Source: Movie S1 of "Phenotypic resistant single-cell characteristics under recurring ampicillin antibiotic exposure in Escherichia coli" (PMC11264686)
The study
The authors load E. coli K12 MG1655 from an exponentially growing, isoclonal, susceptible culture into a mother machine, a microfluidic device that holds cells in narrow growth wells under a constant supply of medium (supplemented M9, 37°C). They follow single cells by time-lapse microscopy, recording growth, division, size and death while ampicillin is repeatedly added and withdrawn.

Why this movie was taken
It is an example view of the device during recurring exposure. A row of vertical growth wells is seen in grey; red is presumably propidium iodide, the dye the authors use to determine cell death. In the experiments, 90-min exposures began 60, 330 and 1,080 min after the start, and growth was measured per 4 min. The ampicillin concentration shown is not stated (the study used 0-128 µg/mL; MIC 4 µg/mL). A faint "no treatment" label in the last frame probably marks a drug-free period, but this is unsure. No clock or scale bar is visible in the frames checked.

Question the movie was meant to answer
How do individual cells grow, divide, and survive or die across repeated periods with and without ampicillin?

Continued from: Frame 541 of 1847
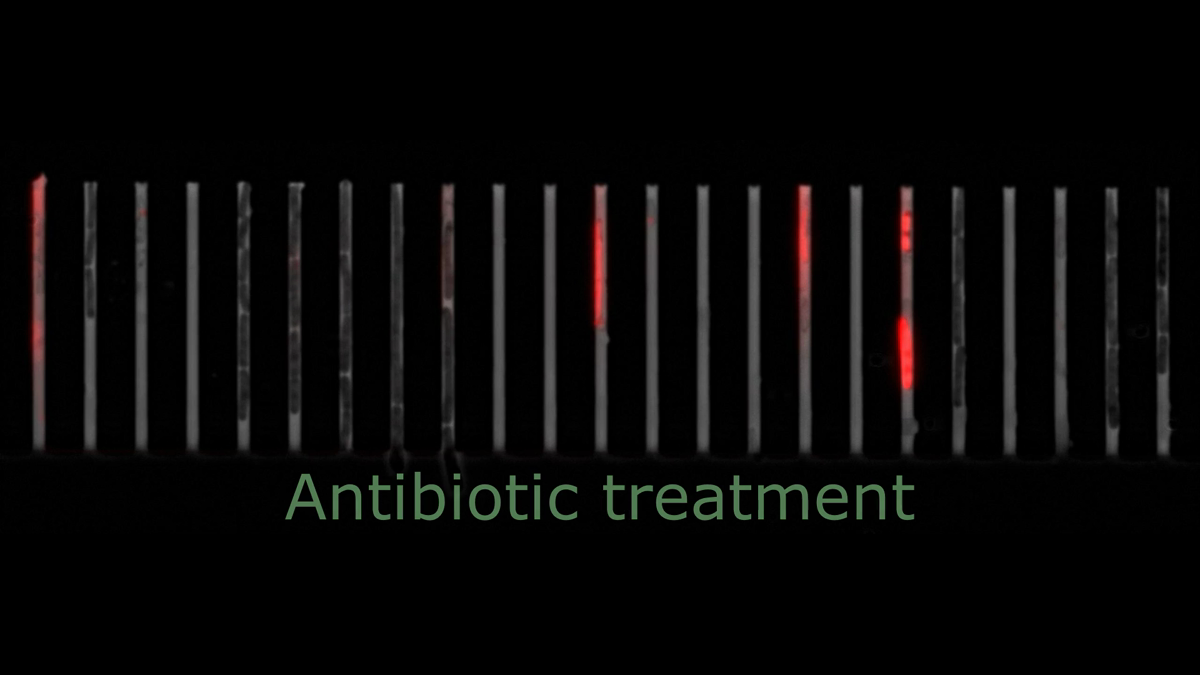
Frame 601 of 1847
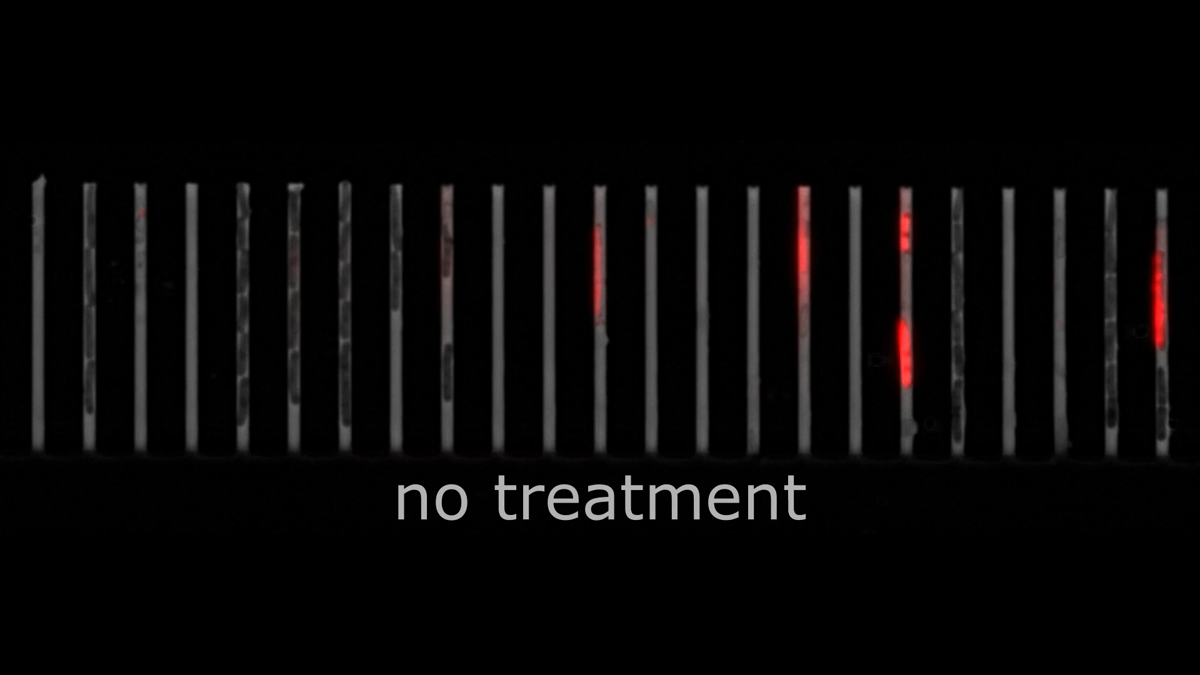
Ampicillin is now labelled as withdrawn, and most surviving lineages are restoring a normal growth and division cycle, although one death comes after the label changes. One file nearly doubles in length, reaches its mouth and sheds an outer member. Another expels a very long cell, leaving a short closed-end cell that lengthens by about half. By the end, the resident files are mostly regularly septate rods with no filaments protruding from their mouths, consistent with renewed PBP3-dependent septation.

The death is informative because the cell was hardly growing. In the file at one end of the row, a long, unusually dark closed-end rod had barely changed length for the best part of an hour while its neighbours grew and divided. It then jumped toward the mouth, left pale material behind it, and took up propidium iodide faintly, then intensely. Near-arrest therefore delayed failure without preventing it; lingering wall damage, still-acylated PBPs or slow drug clearance could explain the timing. Its mouth-side relative stays dark and unstained but, anchored only behind a corpse, risks washout.

At the opposite end, a diffuse signal without rod outlines streams into the channel and vanishes, leaving an empty well. It was probably nucleic acid released by lysis, so stain extent does not count dead cells.

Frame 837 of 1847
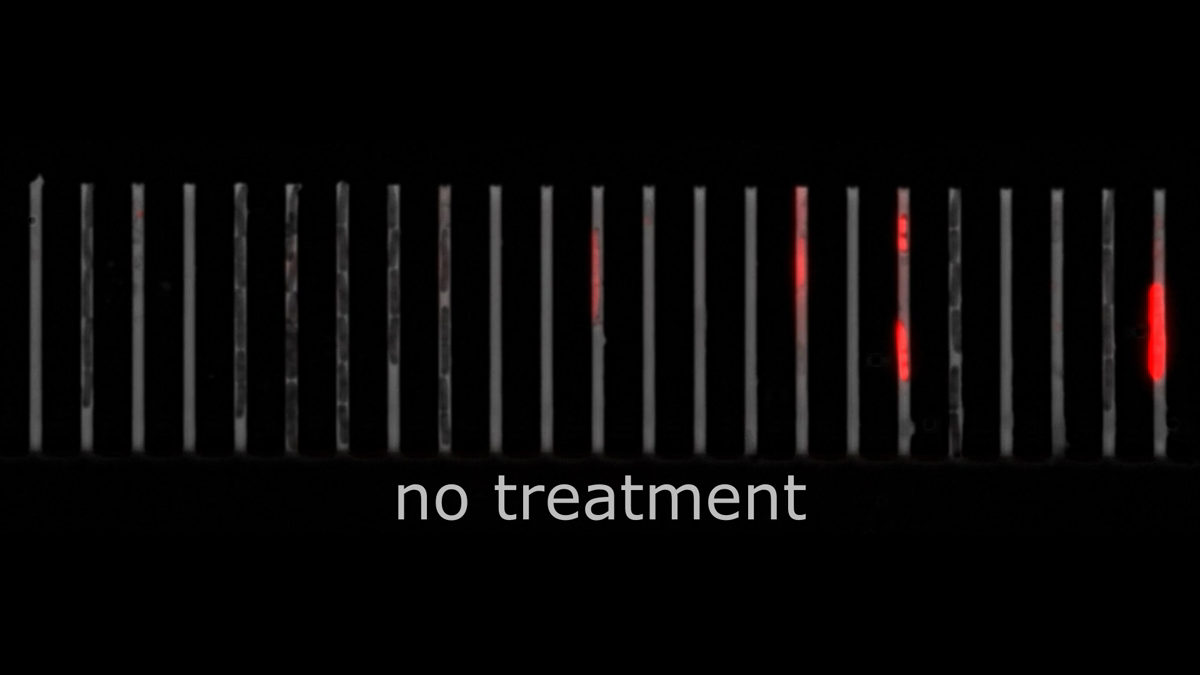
The surviving lineages run a steady cycle of growth, division and loss to the channel, with enough cross-linking activity to finish septa again. One closed-end file roughly doubled until it nearly filled its well, shed its outer members, and regrew. Others repeatedly delivered rods to their mouths, leaving septate files without new bulges. At 4 min per acquired image this covers about 2.6 hours, roughly five doublings, so little acylated PBP or damaged wall should remain undiluted.

The faintly tinted cells beside an early ghost grew and divided until they reached the closed end and joined the file below, filling the well to its mouth. Their small closed-end member later lost its dark cytoplasm without staining strongly, a rare drug-free loss, while its neighbours kept growing.

No resident cell newly fills with dye. The late casualty already staining brightened along its whole body while keeping its rod outline. It then slid partway toward the mouth and stopped, with no dark cell growing behind it, and soon afterwards its unstained mouth-side relative disappeared, probably washed out, ending that visible lineage as feared. Corpses can therefore shift passively. One older corpse faded, through nucleic-acid loss or bleaching.

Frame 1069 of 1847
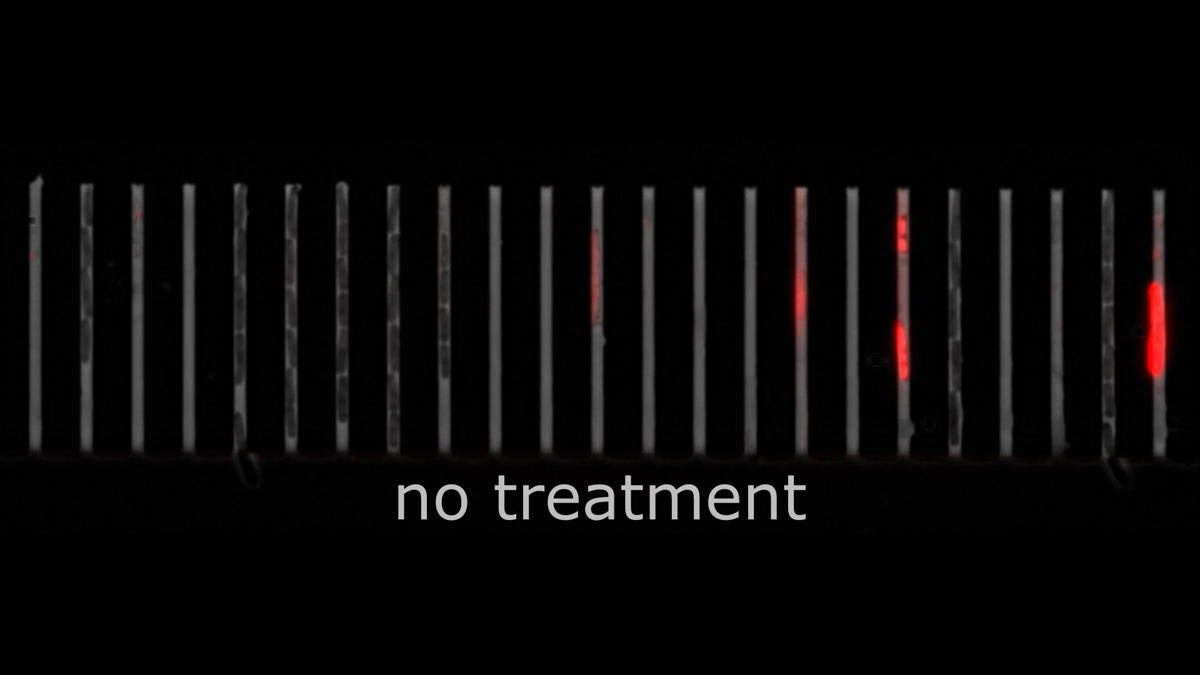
The survivors' descendants continue balanced growth: all eight living lineages persist, turning wall synthesis into regular divisions and sending surplus cells into the channel. One file shed a rod from its mouth and then lengthened by roughly half to refill most of its well, and others left rods tilted in the channel flow. These are short rods, unlike the overlong cells expelled after exposure, so elongation and PBP3-dependent septation are again in step. At the earlier pace this adds about 2.6 drug-free hours, probably enough to dilute any remaining acylated PBPs to insignificance.

Faint propidium iodide in two living files weakened. In one of them the signal stays at the same depth in the well while generations of cells slide past, so it is probably dye-bound residue on the well wall rather than permeable cells.

No resident cell newly fills with dye, and no corpse resumes growth. One stained mass drifts slowly mouthward and dims with no dark cell behind it, suggesting passive displacement with nucleic-acid loss. The brightest corpses hardly dim under the same imaging, making bleaching alone a less likely explanation, although saturation could hide some loss.

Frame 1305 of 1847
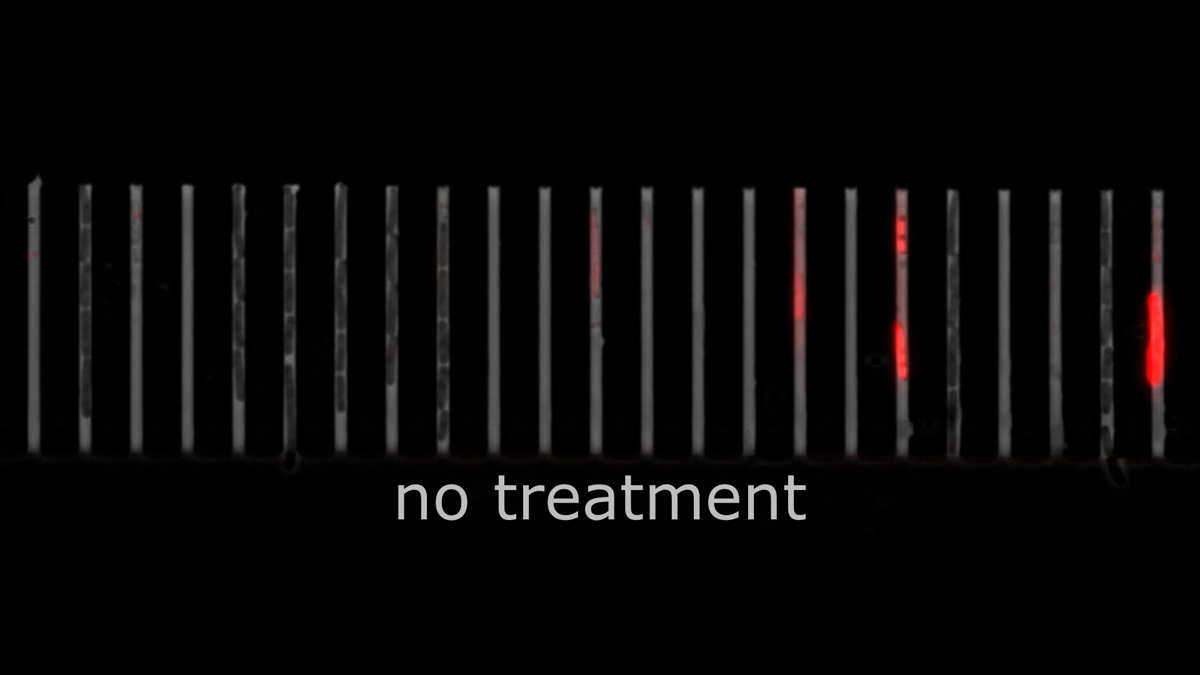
All eight living lineages remain in balanced exponential growth, and none shows any visible after-effect of the second exposure. Their files repeatedly reach the well mouths, lose outer rods to the channel and refill. In one case, a file that had left its outer well empty extended until a rod tipped out, then retreated behind a new row of septate cells. The rods stay short, without filaments or bulges, so elongation and PBP3-dependent septation remain coupled. At the earlier pace this adds roughly 2.6 drug-free hours, about five doublings, so the cells that meet any third exposure will probably be descendants with newly made wall and unacylated PBPs.

The dead contribute nothing to this turnover. The brightest corpse creeps slightly mouthward and another jumps back toward its closed end; both keep their length, indicating passive slipping rather than growth. A fainter remnant keeps losing propidium iodide signal, probably as its nucleic acid degrades or leaks out. No resident cell newly fills with dye, and wells without living cells are not recolonised, so lineage loss there persists.

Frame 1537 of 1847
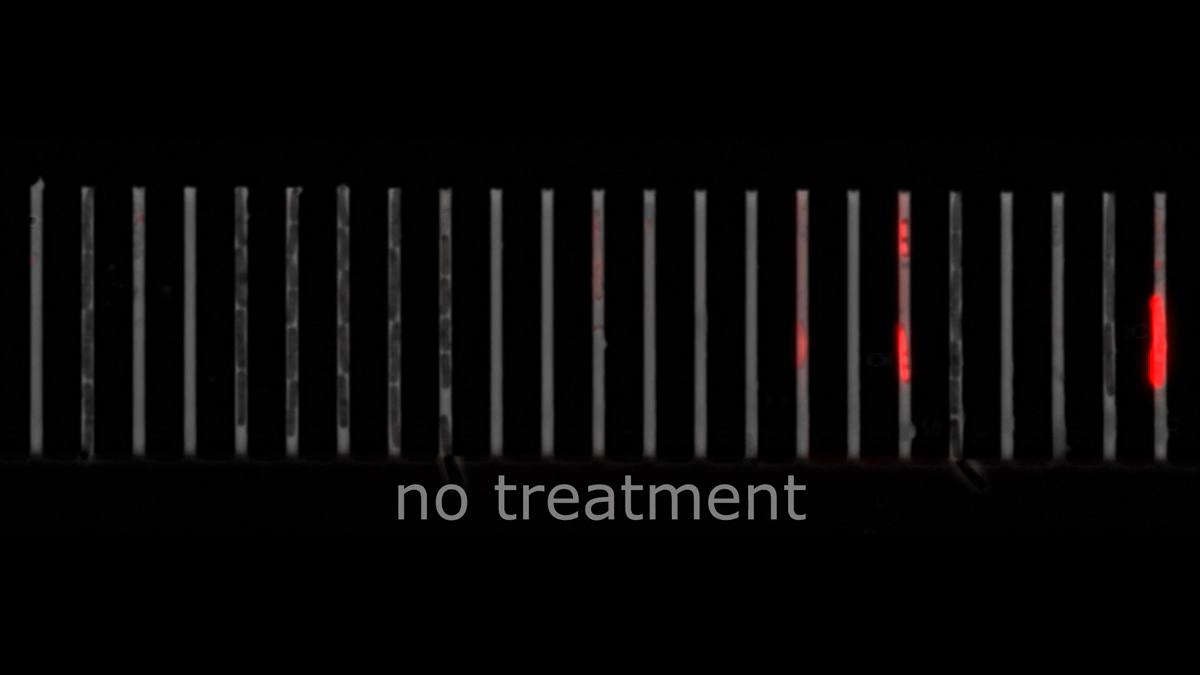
The eight living lineages stay in balanced growth up to the end of the drug-free period, so the next ampicillin dose will meet walls under active construction, as the first did. Files keep cycling: one shed its outer members, shortened, then refilled and pushed a rod into the channel, while another emptied its outer well by losing cells. Rods remain short and regularly septate, and no resident cell newly fills with propidium iodide. At the earlier pace this interval adds about 2.6 hours, bringing the population close to the planned 1,080-min exposure, so the fading label probably marks its approach. Some 11 hours after the second dose was labelled as ended, acylated PBPs should be diluted away. If survival depended on transient cell state, these descendants should be vulnerable again, whereas heritable protection would spare them.

One stained mass slid mouthward, then stopped, without lengthening and with no dark cell behind it, which supports passive slipping of a corpse. The brightest corpses barely changed, and wells without living cells remained unrecolonised.

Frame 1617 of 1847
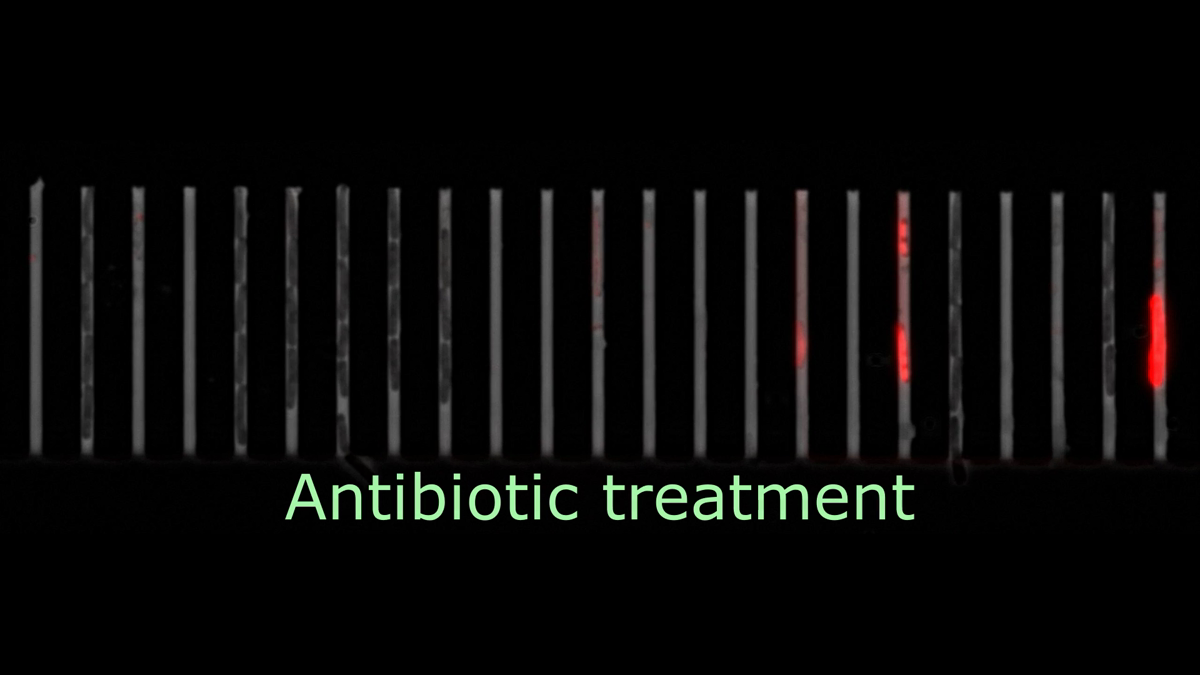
The eight living lineages have entered the third labelled exposure and are still growing, so ampicillin has not yet visibly broken any wall. One file filled its well, lost its outer members, including a long stretch with no clear septum, then lengthened by roughly half. If the earlier pace holds, that took just under 20 minutes, close to the untreated rate. A neighbouring file ended with short, separated rods at its mouth, one tipping into the channel, so cells there are still completing separation. In the next file, the outermost segment is longer than before, but one normal cycle could explain that.

No living file bulges, ghosts or fills with propidium iodide, and the old corpses hold their stain. In the first exposure death also followed a lag, so this probably reflects drug arrival, PBP acylation and the time needed for hydrolases to weaken new wall. It is not evidence of acquired protection.

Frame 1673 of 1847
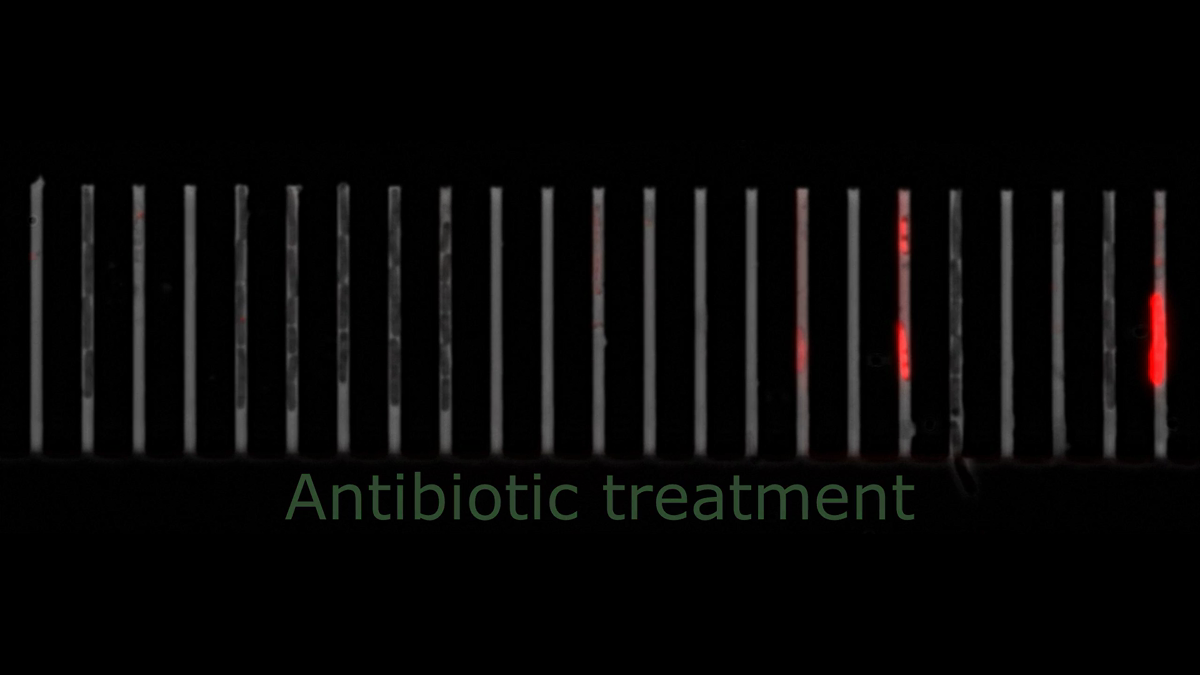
All eight living lineages are still growing and dividing as the third-exposure label fades, and none shows visible ampicillin damage. Files repeatedly grow toward their mouths, shed outer members and regrow; one lengthened by about a third before losing cells again. Their members remain short, with clear septa and no bulges, ghosts or new filling with propidium iodide, so PBP3-dependent septation still keeps pace with elongation. The old corpses are essentially unchanged.

By the label, exposure has lasted about 75 min, well past the roughly 40-min lag before the first lysis in round one. Moreover, the cells have not even become longer, although lengthening accompanied killing in both earlier rounds. Slow wall failure under an active drug would not predict this. The simplest reading is that little or no effective ampicillin is reaching the cells yet, through a label running ahead of delivery or a weaker dose, for example after hydrolysis of stored drug. Heritable protection arising alike in eight separate lineages is possible but less likely. Growth arrest is excluded.

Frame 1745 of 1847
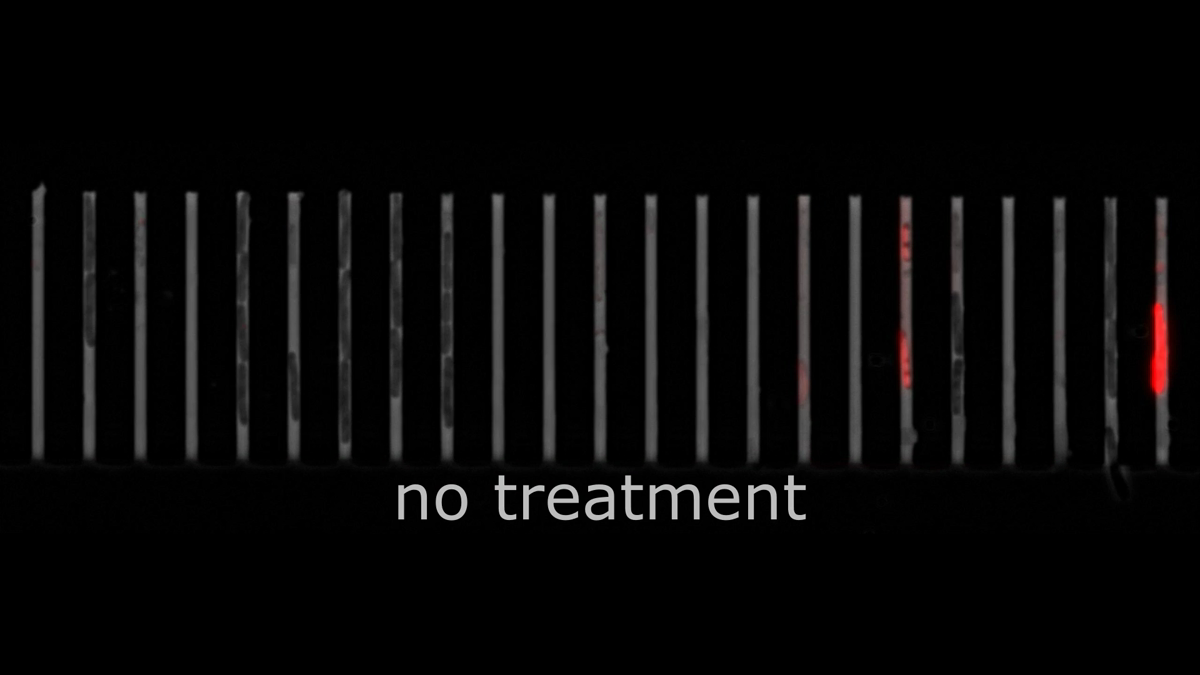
Ampicillin's effects now appear for the third time, although treatment is labelled as over and most of this interval passed as ordinary growth. In the last dozen or so minutes the longest cells became about a fifth longer. Three lineages also lost members almost at once. In one, dark cytoplasm vanished behind a single intact mouth-side rod. In another, the closed-end part turned pale with only faint propidium iodide. In a third, the mouth-side cell turned pale and was gone by the next image, leaving the file well short of its mouth. The closed-end cells could not have slipped past the rods blocking their exit, so rapid lysis fits best. Other files still grow, one delivering a rod into the channel.

Just as these changes begin, every corpse starts to dim together, including the bright ones, by very different fractions. The same shared dimming came with the lengthening and lysis of the second round, so a change of medium that lowers free dye probably also brings the drug, and the label ran ahead of it. Low dye would also explain why the new ghosts stain so weakly. Heritable protection across all eight lineages now looks unlikely.

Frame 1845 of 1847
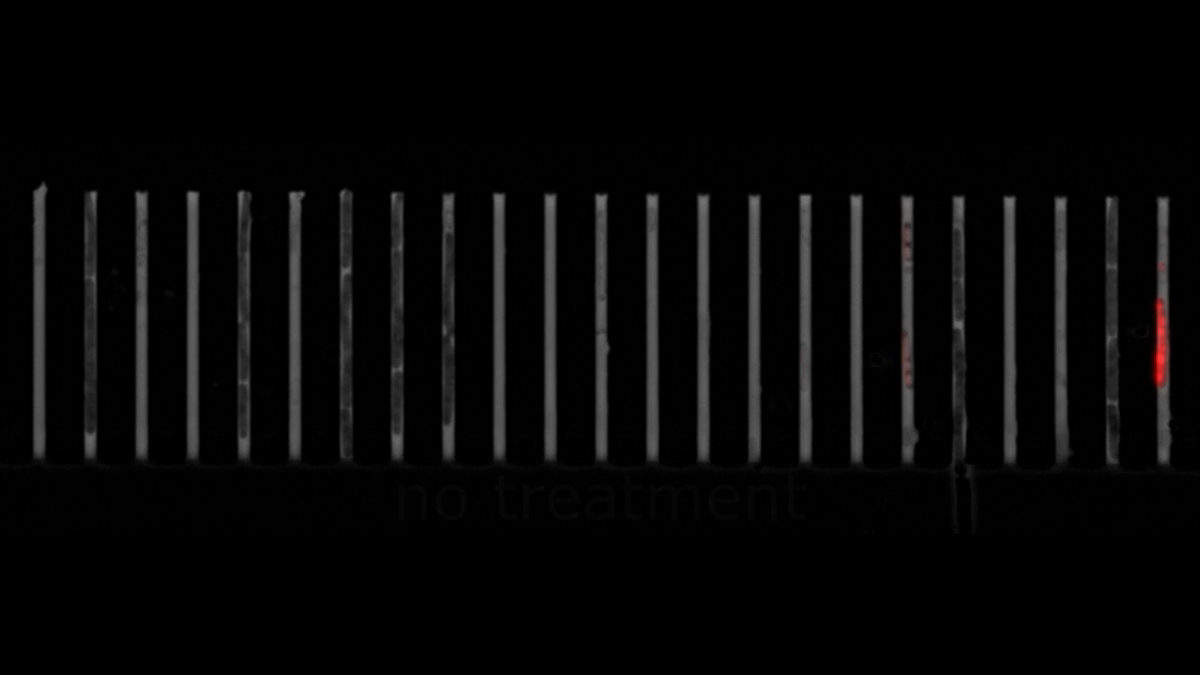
The survivors are elongating faster than they divide, as in the two earlier rounds, and one of the eight lineages has been lost. The longest cells in the files reached about 1.4 times their drug-free length, with some wells holding a single undivided rod over half their depth, while files still doubled in roughly 30 min. This points to a block in septation, probably through PBP3, rather than untroubled regrowth. Septa reappear and the longest cells shorten toward the end, so recovery may be starting.

The lone mouth-side rod left by lysis disappeared early and unstained, probably washed out with no relative behind it, and its well stayed empty. In the other lineage that lost its closed end, the faint propidium iodide vanished and the intact cells grew back over about two-thirds of the vacated stretch, while also reaching the mouth and pushing a long rod into the channel. Growing cells can thus reclaim space from a soft ghost. Seven lineages persist through partial killing, which does not by itself demonstrate heritable resistance.

No resident cell newly stains, but this is weak evidence because all corpses keep dimming, now including the brightest. Since an earlier shared dimming reversed, falling dye in the medium explains this better than bleaching.

